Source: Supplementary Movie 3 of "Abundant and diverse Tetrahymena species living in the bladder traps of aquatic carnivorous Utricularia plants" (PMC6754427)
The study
The authors collect Utricularia plants and pond water in Taiwan, look for ciliates of the genus Tetrahymena (pear-shaped single cells that swim with cilia), and identify isolates by COX1 DNA barcoding. Utricularia uses bladder traps to capture and digest small organisms.

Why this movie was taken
It is one of two movies of wild plant samples in which a trap has caught an animal. It is a single-panel light-microscope view of a bladder trap on its plant, with the captured prey, described by the authors as decaying. No fluorescent marker, stain or experimental treatment is described for it; the colours appear to be those of the specimen and lighting. The first and last frames are at different magnifications, the last being a closer view of where the prey meets the trap. The Utricularia species, the kind of prey, the frame interval and the scale are not stated, and no clock or scale bar is visible in those two frames. Many frames in the file are duplicates.

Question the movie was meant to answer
Are any microorganisms visible in or around the trap and the prey, and if so, where are they and what do they do?

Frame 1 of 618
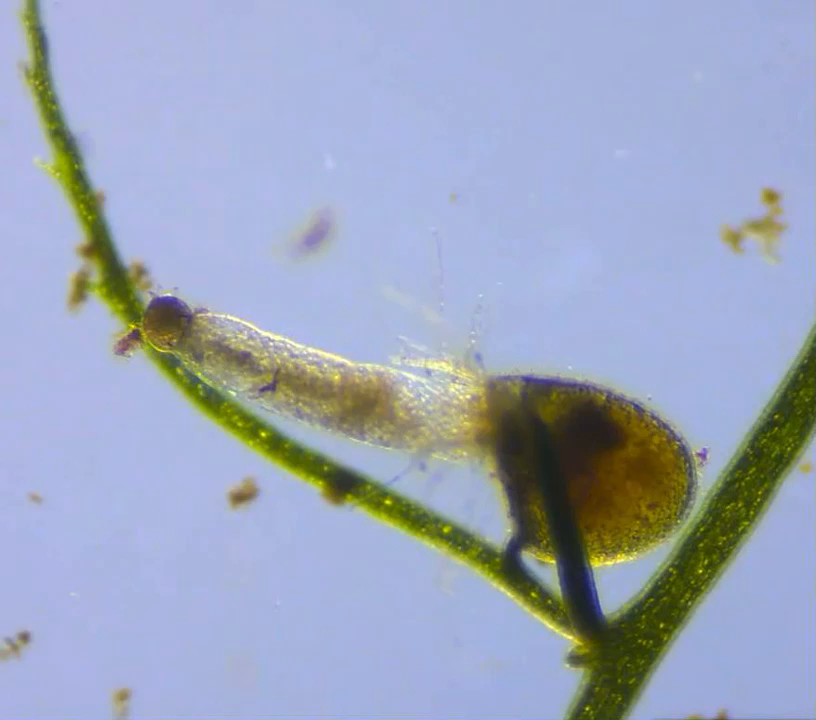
A Utricularia bladder trap holds an elongate animal by one end in its mouth. The prey has a rounded, dark head capsule and a long soft body, so it is probably an insect larva, perhaps a midge, caught tail first, with its head and most of its body still outside. Other work reports this same outcome for mosquito larvae too large for the bladder (PMC4717191). Fine filaments around the mouth are probably the trap's antennae and bristles, which in other work guide prey toward the door.

In a working Utricularia trap, glands pump water out so that the elastic side walls bow inward under tension. Prey touching the trigger hairs make the door buckle, water rushes in within milliseconds, and the door recloses. Gland hairs inside then release enzymes and absorb nutrients, and the lumen often houses bacteria, algae and protists. Here a body this wide probably wedges the door and stops the trap from sealing and resetting, and could leave a route between lumen and pond water.

The trap appears to be seen from its flat side, so its rounded outline cannot show whether the side walls are bowed in. Its dense, dark contents suggest earlier meals or accumulated debris. The prey's patchy, translucent interior fits the authors' description of decay, though one frame cannot prove death. No microorganism can be identified at this magnification, so the question is whether ciliates or other microbes are working in the trap, the carcass or the junction between them.

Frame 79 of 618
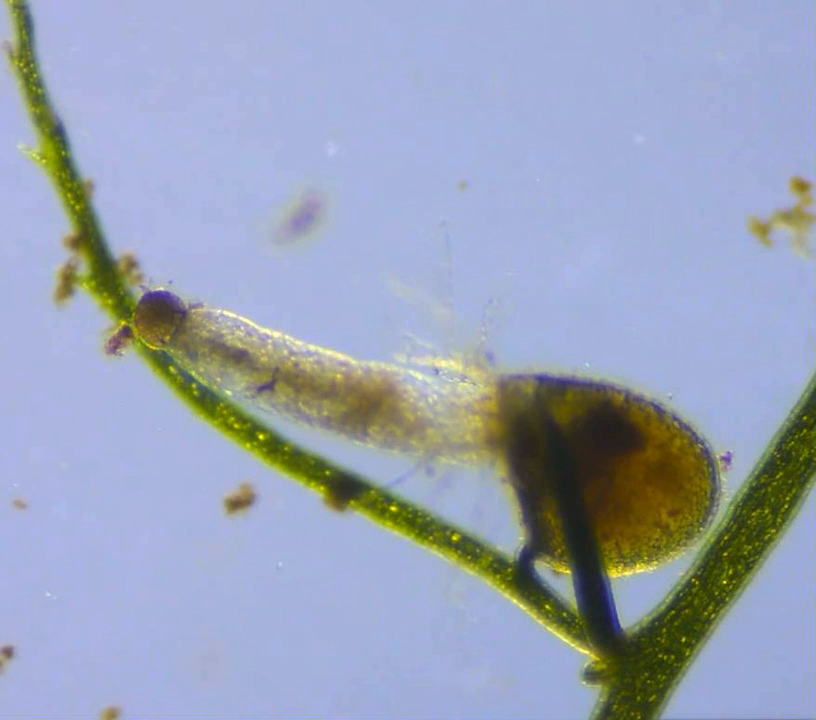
The larva keeps the same posture, its head capsule resting by the plant's stem and its body bent the same way, but this stretch says almost nothing about whether it is alive. The movie repeats essentially one still image until about frame 69, so a living larva, a firing trap or swimming microbes would look equally motionless there. Only the last few frames change, and they show the view moving closer.

In those frames the larva still does not bend or twitch, and the dark mass inside the bladder stays in place. The bladder's apparent growth is zoom, because prey, stem and trap all enlarge together, so it is not water uptake. A wedged door would probably prevent suction from rebuilding, but resetting takes about 15 to 30 minutes in one species (PMC4717191), and the trap's outline from this side would not show it clearly. Decay of the prey remains the authors' description, and no microbes can be made out yet.

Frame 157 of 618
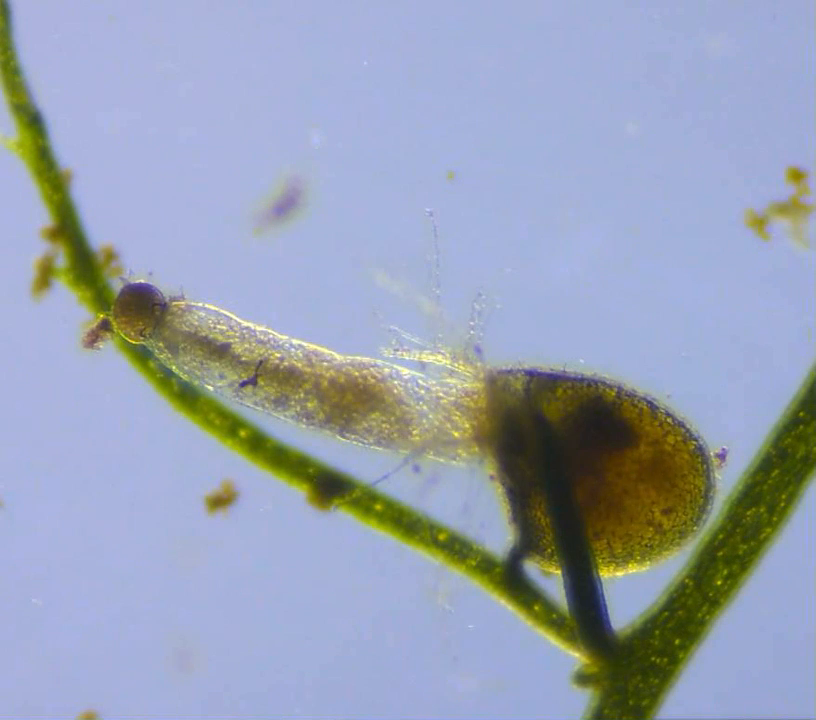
Something inside the larva is now moving while the larva itself stays inert. With the plant held in register, the fine granular texture of the body beside the trap mouth rearranges within about a dozen frames, whereas the trap's antennae, its wall and the stem keep their patterns. A focus change alone should alter all of them together. The larva's outline does not bend or twitch, so gut contractions or struggling are unlikely to be the cause. The most probable reading is a crowd of small motile organisms in softened tissue, although individual bodies are barely resolved at this magnification.

A shift of focal plane also shows the body better: a thin, clear outer cuticle still encloses patchy, granular contents. That fits soft tissues breaking down inside tougher chitin, through the prey's own enzymes, microbes or both. Static fat body could look granular, but should not shuffle in this way.

The slender branched filaments above the mouth are clearer, which supports reading them as the trap's antennae. The blurred spindle in the water shows no independent swimming, so it is probably debris.

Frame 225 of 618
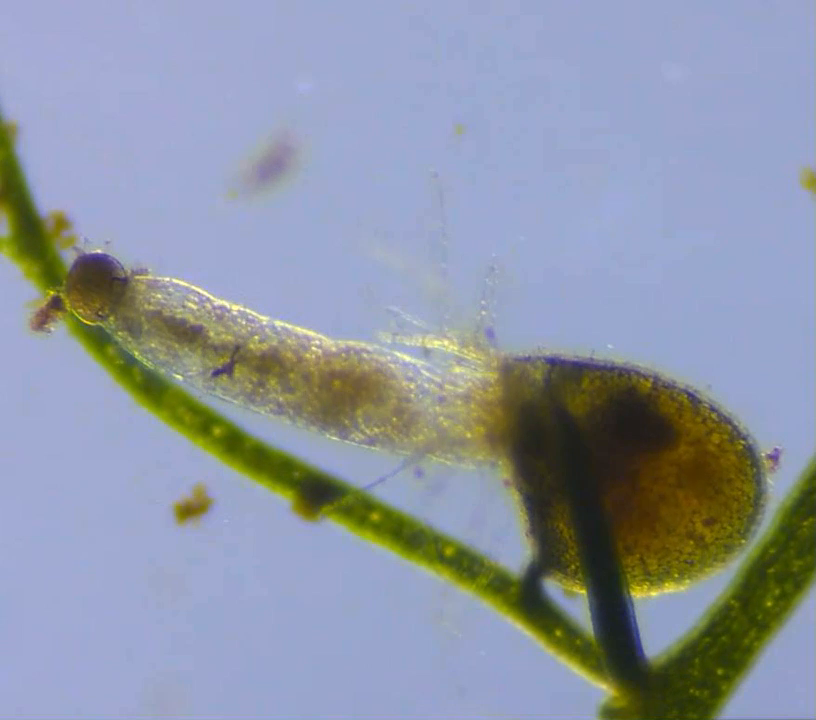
The contents of the dead larva keep churning while its body wall and the trap stay still. The granules between midbody and trap mouth shift continually relative to one another, and by about 16 frames much of the pattern beside the mouth has been replaced, while antennae, wall cells and stem are almost unchanged. The cuticle and the small forked dark mark hold their places, so the larva is not wriggling and the mark is probably pigment or attached debris. Motion confined to the soft contents points to motile microbes inside the carcass, plausibly ciliates, perhaps carrying loosened fat or tissue along with them. Later in the interval prey, bladder and stem enlarge together, which is zoom rather than swelling.

The bladder's wall cells now show as a fine mosaic around its rounded margin, and the wall looks intact. In other Utricularia this wall is mainly two cell layers thick (PMC4717191), which lets the side walls flex and store elastic energy; that bowing would be hard to see from this side. The dark mass inside and a small dark speck deeper in the bladder hold position, which fits settled prey remains or detritus. No swimmer can be picked out in the open water.

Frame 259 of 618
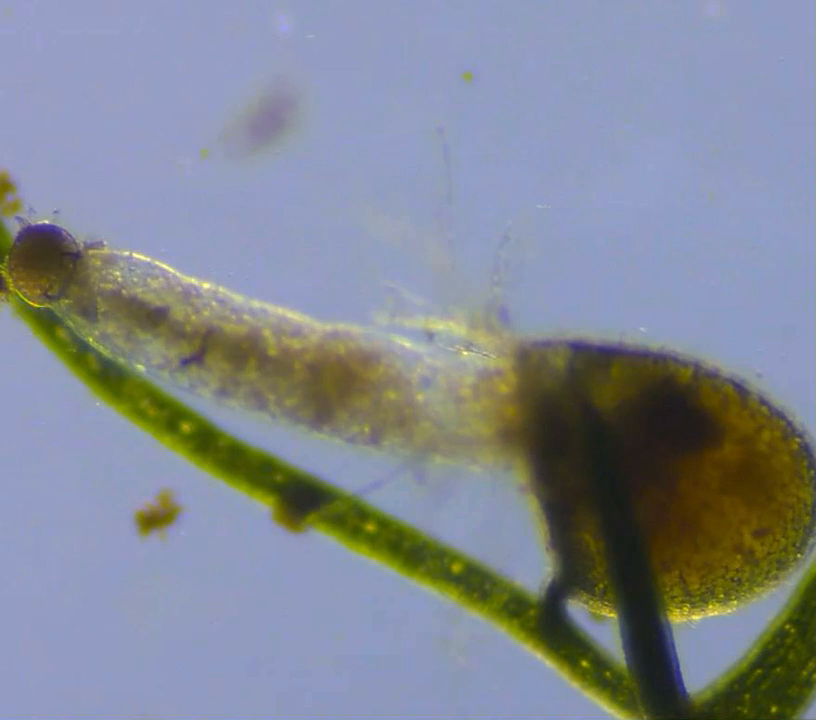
The larva's contents continue to stir near the trap mouth while the view moves closer and the focus shifts. Their fine pattern beside the mouth is about half replaced within some 16 frames, more than in the antennae, the bladder wall or the stem, so zoom and defocus do not account for all of it. The cuticle keeps its bend and the forked mark keeps its place, so the movement still belongs to what is inside the carcass. Blur keeps the individual bodies from being resolved, and their identity stays open.

The bladder stays rounded, and its dark mass and the small speck deeper inside hold their positions relative to the wall. The speck is therefore more likely settled debris than a swimming cell, though a resting organism is possible. Near the lower margin, the bladder shows a few short, dark, hair-like lines among its wall cells. These do not move and are probably part of the trap, such as surface hairs or glands, or else attached filaments. Where the larva enters the mouth, a fine streak has sharpened among the bristles, most likely a bristle or cuticle edge coming into focus.

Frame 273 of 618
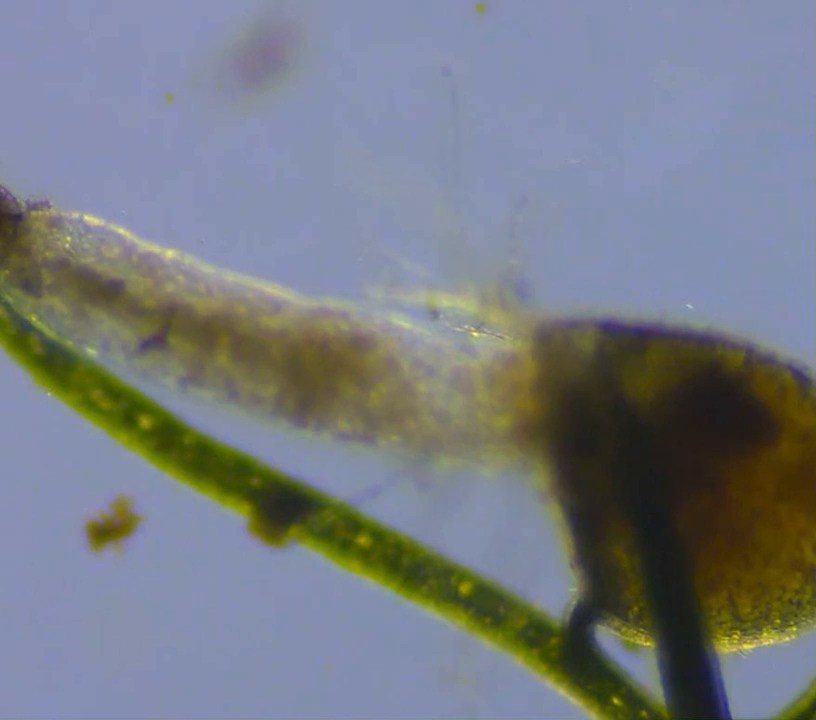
Neither the trap nor the larva's body wall visibly acts over this interval, and the stirring inside the carcass can no longer be judged well because the body is out of focus. The larva, its forked mark and the dark mass in the bladder keep their places relative to one another as the view magnifies, so the head capsule leaving view is not the animal being drawn inward. Softer detail in the body and bladder wall reflects defocus, not advancing breakdown or microbes coming to rest.

The surrounding water gives a further clue: the small specks, possibly algal cells, and the debris clump beside the stem stay almost fixed relative to the trap. A firing trap would draw water sharply toward its mouth, and many ciliates beating freely around the carcass could stir nearby particles. Neither effect is seen, which fits an inactive trap and microbes kept inside the larva's cuticle. These particles lie some way from the mouth, however, so weak local currents there, or small ciliates inside the bladder, could go undetected.

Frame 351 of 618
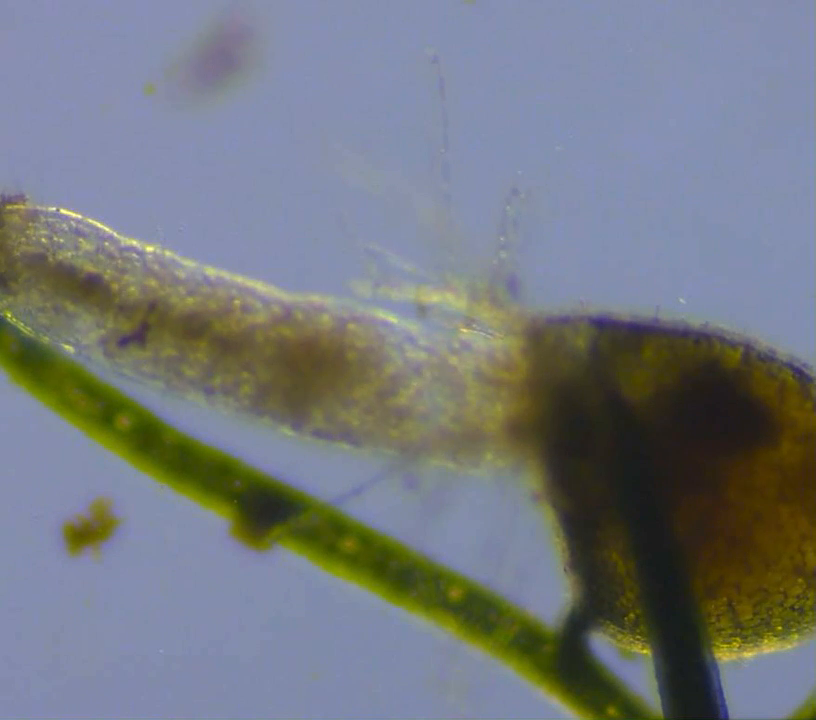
The trap and the larva's body wall stay still while the focal plane moves down through the stem and returns toward the prey. The larva's granular texture blurs and then comes back inside the same bend, with the forked mark in place. The sweep of focus hides how far the contents moved during this stretch, since even the antennae and bladder wall change appearance, so it neither adds to nor weakens the earlier sign of stirring. The granules lie densely packed almost to the cuticle and up to the trap mouth. They could be motile microbes mixed with disrupted fat body and gut material.

The trap's antennae are becoming sharper, and at least two look beaded or jointed along their length. That fits rows of plant cells, perhaps with small attached cells or debris; in other Utricularia, such surfaces often carry algae and bacteria. The bladder's wall mosaic also returns with its outline unchanged. The fine line between the stem and larva holds its place, so it is probably a trap bristle or attached filament. No ciliate can yet be identified by shape.

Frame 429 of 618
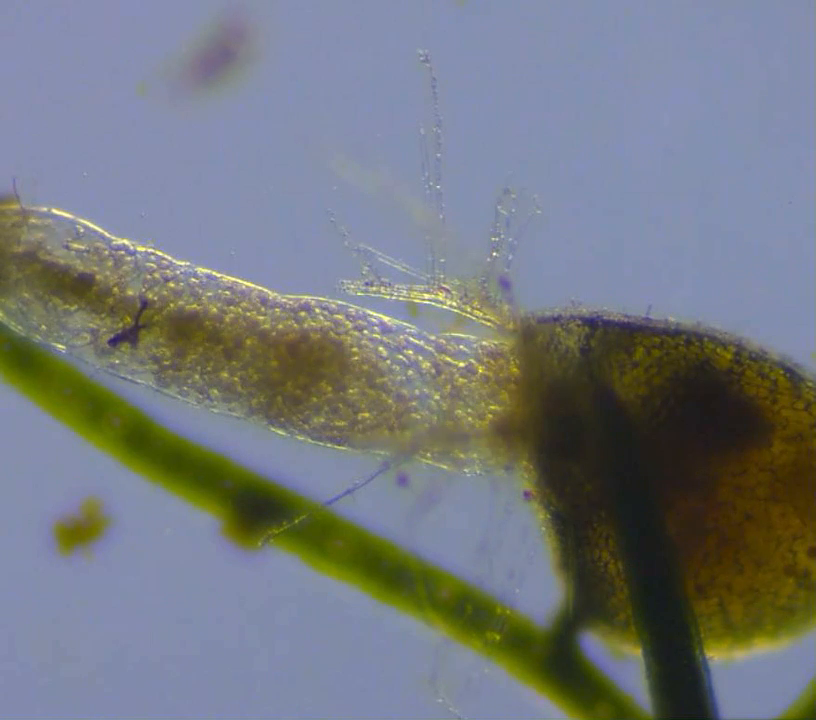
The carcass is full of moving bodies. As focus settles into it, the granular haze resolves into many discrete, rounded bodies of fairly similar size, packed beneath the clear cuticle from the forked mark to the trap mouth, and their arrangement changes continuously. Over about 24 frames, half or more of their pattern is replaced both at midbody and beside the mouth, while the antennae, wall cells and stem next to them stay much the same. The cuticle and forked mark do not move, so this is neither larval wriggling nor zoom. Independent motion of this kind in a dead animal is best explained by motile microbes. Fat-body cells or lipid globules would not move by themselves, though some could be carried along.

The bodies look roughly comparable in size to the bladder's wall cells, which makes them large for bacteria and plausible for ciliates such as Tetrahymena. Ciliates gathered there could feed on bacteria and loosened tissue, but no cilia or feeding can be seen. The antennae now show paired, beaded outlines, supporting multicellular plant filaments. The fine line below the larva extends across the stem with a similar beaded texture, so it is probably another trap bristle. Two small dark bodies beside the mouth hold position, suggesting attached particles or glands rather than swimmers.

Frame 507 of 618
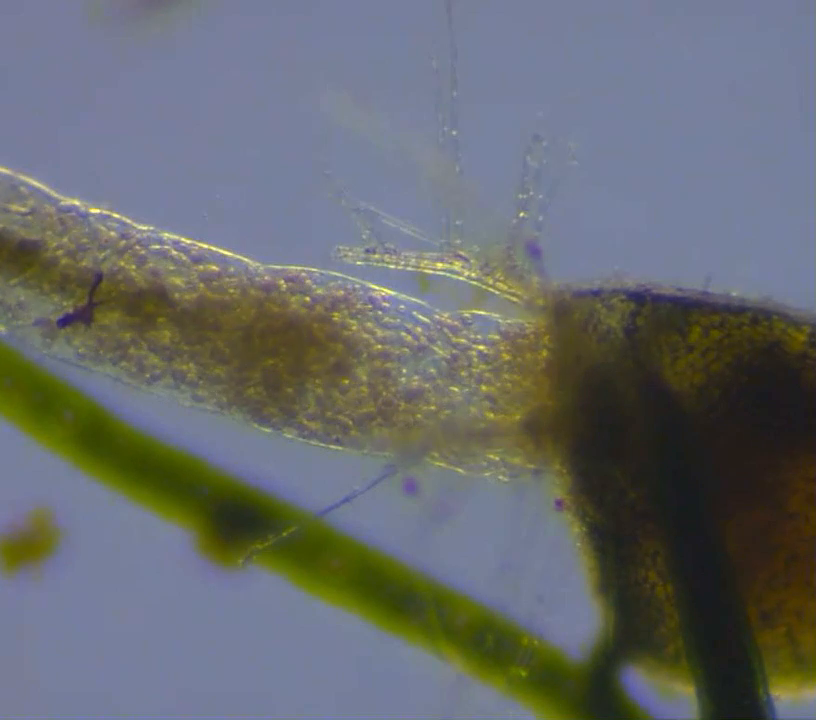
The rounded bodies inside the carcass go on moving, and they stay inside it. Through this interval their pattern is rewritten within a few tens of frames at both edges of the body, at midbody and beside the trap mouth, while the antennae, bristle, bladder wall and stem are nearly unchanged. The larva's upper cuticle does not shift, which rules against gut contractions or a living larva pumping its own fluids. A motile population, probably ciliates judging from the size of the bodies, therefore remains the best reading, and the carcass contents must be loose or fluid enough to let them pass.

No body can be seen spilling into the water beside the mouth, so the cuticle probably encloses them as a sheltered feeding chamber. The water around the larva shows no comparable movement, and the two dark bodies outside the mouth keep their places, so they are not free swimmers. A darker band still runs along the middle of the larva, probably gut remains: it persists as a patch even though the fine texture over it keeps changing. The trap's enlargement late in the interval is zoom, and its darker interior goes with dimmer lighting rather than new digestion.

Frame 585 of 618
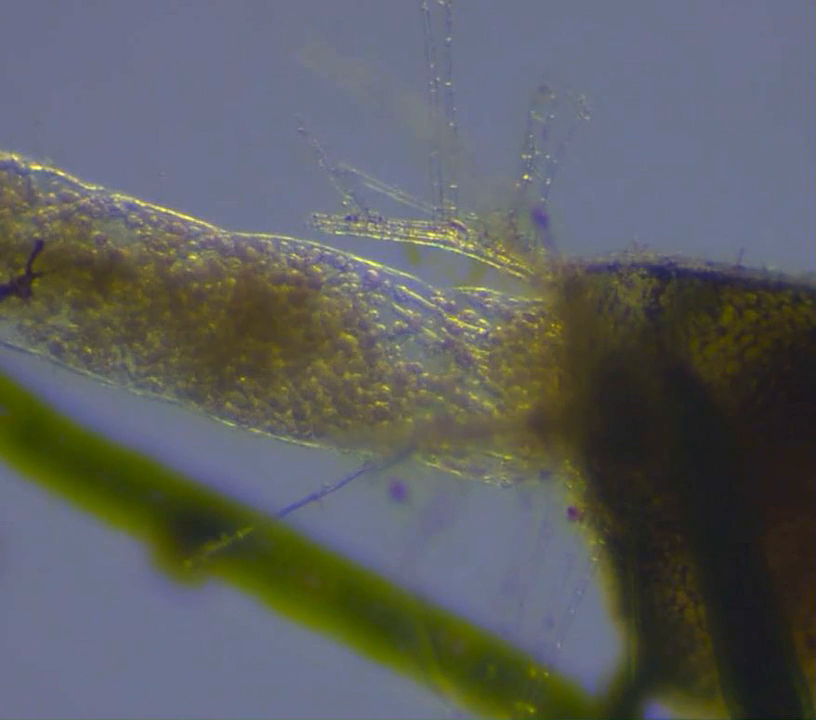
The carcass's contents are still being stirred from within while the dead larva and the trap stay still. The rounded bodies keep changing their arrangement between the forked mark and the trap mouth, more than the sharply focused antennae beside them change under the same zoom, and the mark and cuticle hold their places on the larva. This continues the movement seen in earlier stretches and fits motile cells, plausibly ciliates such as Tetrahymena, grazing on bacteria and loosened tissue, although grazing itself is not seen. Focus and magnification also shift here, and no one body can be followed far through the crowd, so identity is not proven.

The darker midbody patch persists, so the stirring has not dispersed the probable gut remains. A paler zone near the mouth, with fewer bodies in it, is crossed by oblique lines, probably folds in slack cuticle where the trap grips it. Such gaps suggest a partly fluid interior. No body visibly crosses into the water or the bladder, so exchange through the mouth remains unproven.

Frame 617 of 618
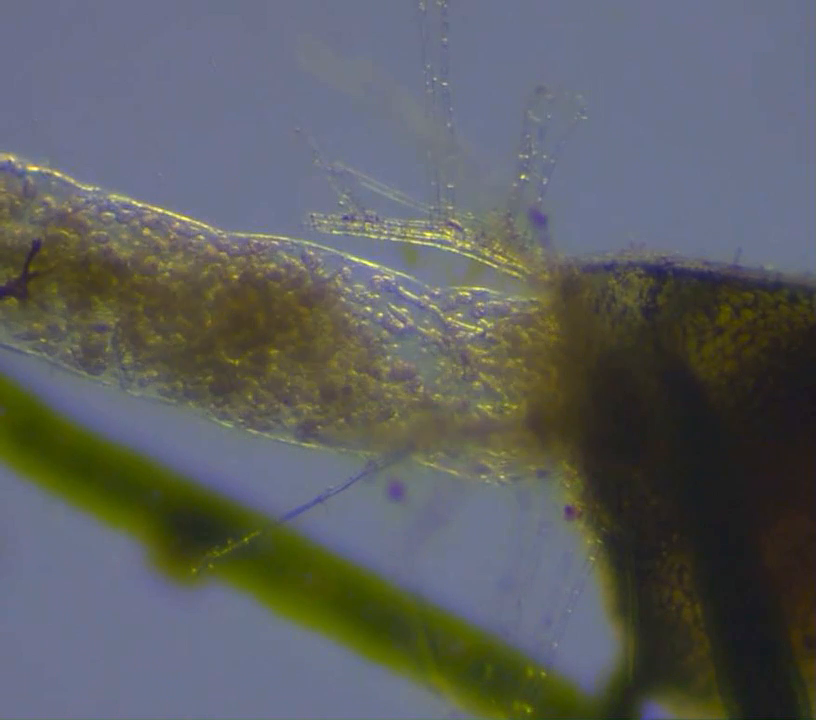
The rounded bodies inside the carcass keep changing their arrangement right up to the end of the movie, while the forked mark, cuticle, antennae and trap hold still. About half or more of their pattern is replaced within some 14 frames, when the antennae beside them are almost unchanged. This continues to favour motile cells over fat-body cells or lipid globules alone. Beneath the lower cuticle, near the mark, rounded bodies now lie in small clusters with clear gaps between them, and a paler space toward the trap mouth stays open, with bodies shifting around its edges. The larva's interior is therefore probably partly fluid, giving cells room to move. A few grains beside that space hold their places in the last frames, so not everything inside is motile. Focus also shifts over the interval, so some of the change may be a different depth coming into view.

If the bodies are ciliates such as Tetrahymena, they are probably grazing on bacteria and loosened tissue inside the cuticle. The darker midbody patch persists, so mixing remains incomplete. No body visibly crosses into the water or bladder. The movie thus places the likely microbes inside the prey, but it cannot establish their identity, feeding or passage through the trap mouth.

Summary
Utricularia glands pump water out of the bladder, so a touch at the door releases suction that draws prey in; glands inside then digest it. Here the catch is already made. At frame 1 a larva, probably a midge, is held tail first, with its head and most of its body outside, as is reported for mosquito larvae too large for the trap (PMC4717191). Its width probably wedges the door and prevents resetting. Until about frame 69 the movie repeats one still image, which tests nothing. After that no firing is seen, though the trap's side walls cannot be judged from this view, and the larva keeps its bend without twitching, which fits a dead animal. Apparent growth of the trap is zoom.

The carcass is not still inside. From about frame 91, soon after the picture starts to move, the texture within the larva rearranges while the antennae, bladder wall and stem keep theirs; this is clear by frames 143 to 199. From about frame 399, closer focus resolves rounded bodies packed beneath the clear cuticle up to the mouth, and they keep shuffling to the end. The cuticle and forked mark hold still, so this is not wriggling or gut movement. Motile cells in partly fluid remains are the best explanation, probably with some tissue globules carried along. A darker midbody patch, probably gut remains, persists throughout.

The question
Yes: microorganisms are very probably visible, inside the carcass, under its cuticle and up to the trap mouth. They move continuously and stay enclosed. Motion can be separated from zoom and focus in most stretches after frame 91, but not during the blur of about frames 259 to 351. The bodies are roughly as large as the bladder's wall cells, which suits ciliates, and the authors' caption calls them Tetrahymena-like. The movie alone resolves no cilia and cannot confirm the genus. Feeding is a guess here, although in the authors' Supplementary Movie 4 such cells crowd onto animal tissue fibres. No swimmer is confirmed in the water, no body visibly crosses between carcass, water and bladder, and the dark bladder contents hide any occupants.

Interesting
1. The larva's tail region, next to the mouth, is paler than its midbody in frames 1, 507 and 617. Trap enzymes or microbes entering from the bladder may break down tissue there first, but gut contents may simply end at midbody. Low confidence. Time-lapse of larvae killed before capture, in traps with and without ciliates, would test this.

2. The cuticle stays largely continuous outside the trap, with moving bodies inside and no visible spillage. It could act as a sheltered feeding chamber that delays nutrient return to the plant, or a dense ciliate nursery that later seeds the bladder. In U. reflexa, trap fluid alone can reach about 50,000 ciliates per millilitre (PMC6297986). Confinement is moderately certain; the function is speculative. High-speed imaging, COX1 barcoding of carcass fluid and isotope-labelled prey could test it.

3. The antennae and a bristle look beaded, and dark rounded bodies sit in fixed positions near the mouth (frames 507 and 617). The beads could be plant cells or attached microbes that seed the carcass. Low confidence. DNA staining and comparison with washed or axenically grown traps would distinguish these.

